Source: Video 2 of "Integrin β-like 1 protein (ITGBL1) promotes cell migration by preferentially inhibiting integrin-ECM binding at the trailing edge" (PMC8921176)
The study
The authors lower or raise ITGBL1 (integrin β-like 1) in cultured human chondrocytes and mouse ATDC5 cells and examine cell migration. Their earlier work described ITGBL1 as a secreted protein that inhibits integrins, the receptors that attach cells to the extracellular matrix.

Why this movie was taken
It is the knock-down condition of a set of three (control, ITGBL1 siRNA, ITGBL1 overexpression). Human fetal femoral chondrocytes were transfected with ITGBL1 siRNA and a membrane-GFP plasmid, then placed on fibronectin-coated coverslips. Green is membrane-GFP, marking the cell membrane; brightness can differ between cells. Single panel, confocal live imaging, stated as one image every 10 min for 7 h; the file has 43 frames. No clock or scale bar is visible in the frames seen.

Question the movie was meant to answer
How do the leading and trailing edges of a migrating cell behave over time when ITGBL1 is reduced?

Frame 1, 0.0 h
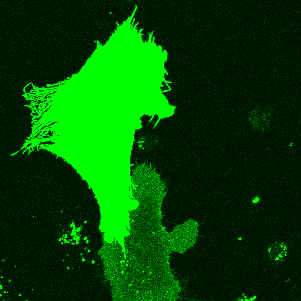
These are human fetal chondrocytes crawling on fibronectin, which they grip through integrins. A migrating cell normally pushes its front out by actin polymerisation, anchors it with new integrin adhesions, and pulls its rear forward by myosin contraction while old adhesions let go. Speed therefore depends on balanced grip: too little and the front slips, too much and the rear stays stuck. ITGBL1, described earlier as a secreted integrin inhibitor, should help adhesions release. With siRNA lowering it, the movie asks whether edges still advance and detach in step; prolonged adhesion is a prediction, not yet something seen.

The strongly expressing cell is already well spread and polarised in shape, with a broad body narrowing to a stalk that reaches the dimmer cell beside it. Its membrane bristles with short, filopodia-like spikes along the broad end, while one flank is frayed into a mesh of fine membrane strands held between two pointed corners. These look like retraction fibres, left where membrane has withdrawn from sites still attached, though a single frame cannot exclude outgrowing filopodia. The dimmer neighbour extends smooth, rounded lobes, probably lamellipodia. Saturated membrane-GFP hides ruffles and any overlap inside the bright cell, so its outline is the readable part. Which end leads is not yet known.

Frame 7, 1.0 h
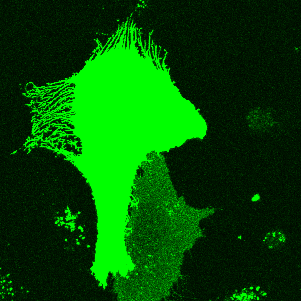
The bright cell now shows its polarity: it advances at the corner opposite the frayed flank and withdraws from that flank and from its apex. The strands on the flank lengthen inward while their outer tips stay put, so they are retraction fibres. The short apical spikes, which I had called filopodia-like, also stretch into long parallel fibres as the margin recedes, so many of them were anchored remnants too. Myosin contraction probably pulls the cell body in while integrin-bound points hold. That fits prolonged adhesion, but normal cells leave such fibres too, so only the control can attribute it to ITGBL1 loss.

The leading corner starts spiky, then after about 0.7 h becomes a smooth, rounded front, probably a lamellipodium driven by branched actin. The stalk is no passive tail: its end lengthens and splays, so the cell is pulling along two axes. The neighbour reshapes its lobe into a point and meets the bright cell's underside at about 0.8 h.

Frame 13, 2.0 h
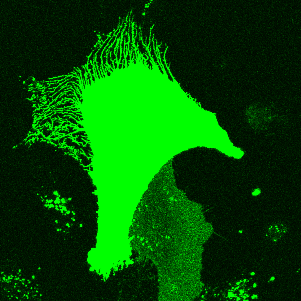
The bright cell has changed how it leads: the broad, rounded front seen at 1.0 h narrows to a point by about 1.3 h, then sends out a thin process that bends back toward the neighbour at 1.7 h and is straight and shorter at 1.8 h. By 2.0 h a thicker, blunt arm occupies that corner. The process was probably a filopodium-like probe, its free swing suggesting weak anchorage, before the front widened around it. Between this arm and the stalk the margin pulls into a smooth arc, as contractile actin bundles do between two firm adhesion sites.

The rear keeps withdrawing at the apex and flank, yet the fibres' outer ends barely move, so many anchorages last at least an hour. The stalk's end widens into a spiky foot but no longer lengthens, and may anchor the cell against the advancing arm. The neighbour retracts its side spike and shifts its base away from the foot, leaving faint strands.

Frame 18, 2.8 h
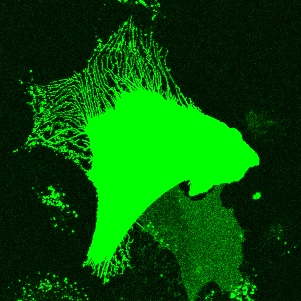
The bright cell is resolving its two-way pull into one direction: a single broad front leads, and the stalk has become another rear. The arm widens from 2.2 h, bristles with short spikes along its tip and underside at 2.3 h, then sends a pointed process toward the neighbour at 2.5 h. The margin fills around that process by 2.8 h, as if branched actin growth followed spikes that had found anchorage. The front gains more breadth than reach.

The stalk's foot, which I suggested was an anchor, begins to shrink at about 2.2 h and narrows from 2.5 h, leaving retraction fibres around its old outline. The apex also withdraws steadily while its fibres' outer ends hold. The body therefore still moves, probably pulled by contraction, despite persistent attachments, arguing against a fully stuck rear.

The neighbour travels the same way, extending its front side and drawing in its base. It meets the new front without an evident recoil, though saturation hides any overlap.

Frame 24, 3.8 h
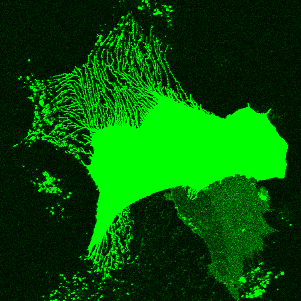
The bright cell now commits to one front, dropping a side protrusion and rebuilding its leading edge in steps. The front tapers to a point by 3.0 h and barely gains ground until 3.3 h, when a thin, straight spike, probably a filopodium, shoots from it. From 3.5 h the edge broadens, and by 3.8 h a wide front has advanced past the spike's base and absorbed it, as branched actin growth overtaking a filopodium would do.

The side process toward the neighbour, which I read as having found anchorage, instead shrinks to a few retraction fibres, so its grip did not sustain growth.

The rear keeps coming in: the apical margin is drawn into a concave step, and the stalk tapers while its fibres lengthen. Their outer ends still hold, so the withdrawing rear, probably pulled by contraction, strips membrane from lasting attachments rather than releasing them.

The neighbour migrates alongside, narrowing its base and reaching a bright particle at 3.5 h, which it may be taking up.

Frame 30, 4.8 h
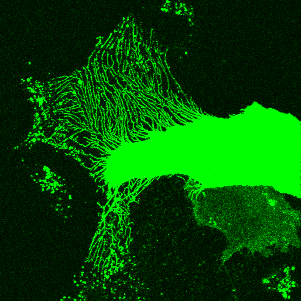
The bright cell finally gives up its second tail, so its axis is now a single front pulling a single rear. The front first advances as a smooth, rounded edge, absorbing the small spikes at its corner by 4.2 h, then leaves the field from 4.3 h, so its tip can no longer be followed. The stalk changes little until about 4.3 h, then collapses into the body by 4.8 h. This rapid shortening suggests contraction, probably myosin-driven, overcame the stalk's resistance.

The stalk leaves a column of retraction fibres whose far ends stay near its old tip. Membrane is again pulled out of its anchorages rather than cleanly freed, but the body still moves. The apical step smooths into a slanting margin as its fibres lengthen.

The neighbour shows the same cycle: its long base shortens markedly by 4.5 h, leaving a short tail, as its front spreads onward. The particle, which lay still until the cell came close, is now carried along behind that front, so the cell has attached or taken it up rather than simply overrun it.

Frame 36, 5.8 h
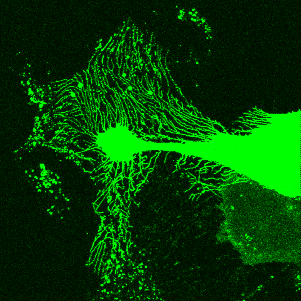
The bright cell's rear stops following its body and begins to spread back the way it came, which revises my picture of a single front pulling a single rear. Its front has left the field. From about 5.3 h the rear's apex-facing margin advances into the old apical fibres, and by 5.8 h it has regained a broad strip of abandoned ground. Meanwhile the part between rear and body narrows to a thin neck. The rounded bulb at its end is thus growing, probably by renewed actin growth on surviving integrin anchorages, though cytoplasm squeezed rearward could add to it. Lasting rear adhesion was predicted for low ITGBL1, but only the control can attribute it.

The body's flanks withdraw, adding branched fibres beneath the neck and parallel ones farther forward. Round swellings multiply on older fibres, from about one at 4.8 h to at least four. They are possibly migrasomes, which in other cells on fibronectin depend on integrin α5 (PMC5674152).

The neighbour clears its tail by 5.3 h, although faint strands remain over the ground it left, and at 5.8 h its trailing margin also starts to extend. Its particle still travels with it.

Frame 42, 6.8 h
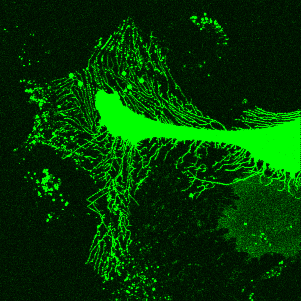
The bright cell's rear keeps protruding away from the departing body, so it is now a sustained second leading end rather than a passive tail. The lobe among the old apical fibres is broad and rounded at 6.3 h, narrows to a point at 6.5 h, and is broad again with a spiky edge by 6.7 h. A bleb would probably have been drawn back in within minutes, so I favour renewed actin growth, perhaps using the surviving fibres and adhesions as footholds. In other cells, daughters respread along retraction fibres after division (PMC7614879).

The body still leaves the field, stretching the neck, but the neck thickens beside the bulb and its narrowest part shifts toward the body. From 6.0 h the narrowest part also roughly doubles in width. Cytoplasm is therefore redistributing rather than being pinched off. The neck also moves sideways, trailing fresh fibres from its underside. The cell is again pulled in two directions.

Two swellings slide along the fibres away from the body, so not all are fixed migrasomes. The neighbour extends its trailing margin further until about 6.3 h, then withdraws it, with little net progress at that edge.

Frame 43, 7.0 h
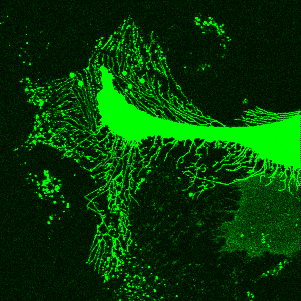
The bright cell's rear is still protruding as the movie ends: its blunt lobe sends a narrow, round-tipped process farther into the old apical fibres within about 10 minutes, several times faster than its earlier spread. This supports active or pressurised outgrowth over passive holding. Renewed actin growth guided by surviving fibres is likely, though a cytoplasmic surge into them is possible. The neck thickens slightly and slides toward the apex, so the rear keeps its cytoplasm and has not detached. Beneath it, the corner rounds in and one strand appears broken into an isolated fragment. Some fibres therefore probably fail by rupture, leaving membrane behind, while most outer ends still hold.

The neighbour's trailing margin withdraws unevenly, leaving faint strands but pushing out one corner.

Over 7 h, with ITGBL1 lowered, the front advanced in steps until it left view at about 4.3 h, while the rear shed persistent fibres, lagged, and from about 5.3 h spread backward. That fits lasting rear anchorage, but the neighbour cleared its tail, leaving only faint strands, so cells vary and attribution needs the control.

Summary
Chondrocytes crawl by extending the front with actin, gripping fibronectin through integrins, and contracting the rear while old adhesions release. ITGBL1, described as an integrin inhibitor, should aid release; siRNA lowers it here, though the movie does not show by how much.

The bright cell began with competing extensions. It withdrew from its flank and apex from the first hour, stripping membrane into retraction fibres whose outer ends mostly held. Its front alternated between narrow probes and broad, probably lamellipodial, advances, becoming wide by 3.8 h and leaving view from 4.3 h. The stalk, a second tail, shrank from about 2.2 h and collapsed by 4.8 h. The last rear then reversed: from about 5.3 h it spread back into its old fibres, forming a bulb on a thin neck by 5.8 h, and it was still joined to the body and protruding at 7.0 h. The dimmer neighbour travelled the same way and cleared its tail by 5.3 h, leaving only faint strands. Lasting anchorage plus renewed protrusion at the rear best explains the bright cell.

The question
In the bright cell, the leading edge advances in steps, by spikes and then broad spreading (2.0 to 3.8 h), so low ITGBL1 does not prevent protrusion. The trailing edge withdraws well until about 5 h, leaving fibres that persist to the end, then stops following and protrudes backward (5.3 to 7.0 h). Front and rear thus fall out of step late on.

The movie answers only partly. The front is lost after 4.3 h, saturation hides ruffles, adhesions are unlabelled, and only two cells show a labelled outline. In the companion control movie, one cell also leaves long-lived branched fibres, so these are not specific to knock-down. Its rear, however, keeps sliding forward without a bulb or clear reversal. The overexpressing cell keeps a thin tail for hours, and another part of its margin briefly re-spreads at 5.0 h. With one main cell per condition, rear reversal cannot yet be attributed to ITGBL1 loss; more cells and rescue are needed.

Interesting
The rear regrows among its own retraction fibres (5.3 to 7.0 h). Old adhesions may serve as tracks for a reversal of polarity, as daughter cells respread along retraction fibres after division in other systems (PMC7614879). The regrowth is clear; fibre guidance is a moderate guess, and a cytoplasmic surge is possible. Labelled actin and paxillin, Arp2/3 inhibition, and laser cutting of fibres would test it.

Round swellings multiply on old fibres after 5.0 h, and two later slide outward. They could be migrasomes, which in other cells on fibronectin depend on integrin α5 (PMC5674152), transported membrane beads or tension-driven beading. The swellings are clear; their identity is uncertain. Tetraspanin-4 labelling, electron microscopy and integrin blocking would help distinguish these.

The two cells migrate together without evident recoil, and both extend their trailing margins for a time near 6 h, but only the bright cell's reversal lasts. Contact may align them, while differing knock-down or adhesion may separate their fates. Secreted ITGBL1 could also be shared between cells. Confidence is low with one pair, and the neighbour's dim label makes its strands hard to compare. Isolated versus paired cells, and mixed cultures with per-cell siRNA labels, would test these ideas.

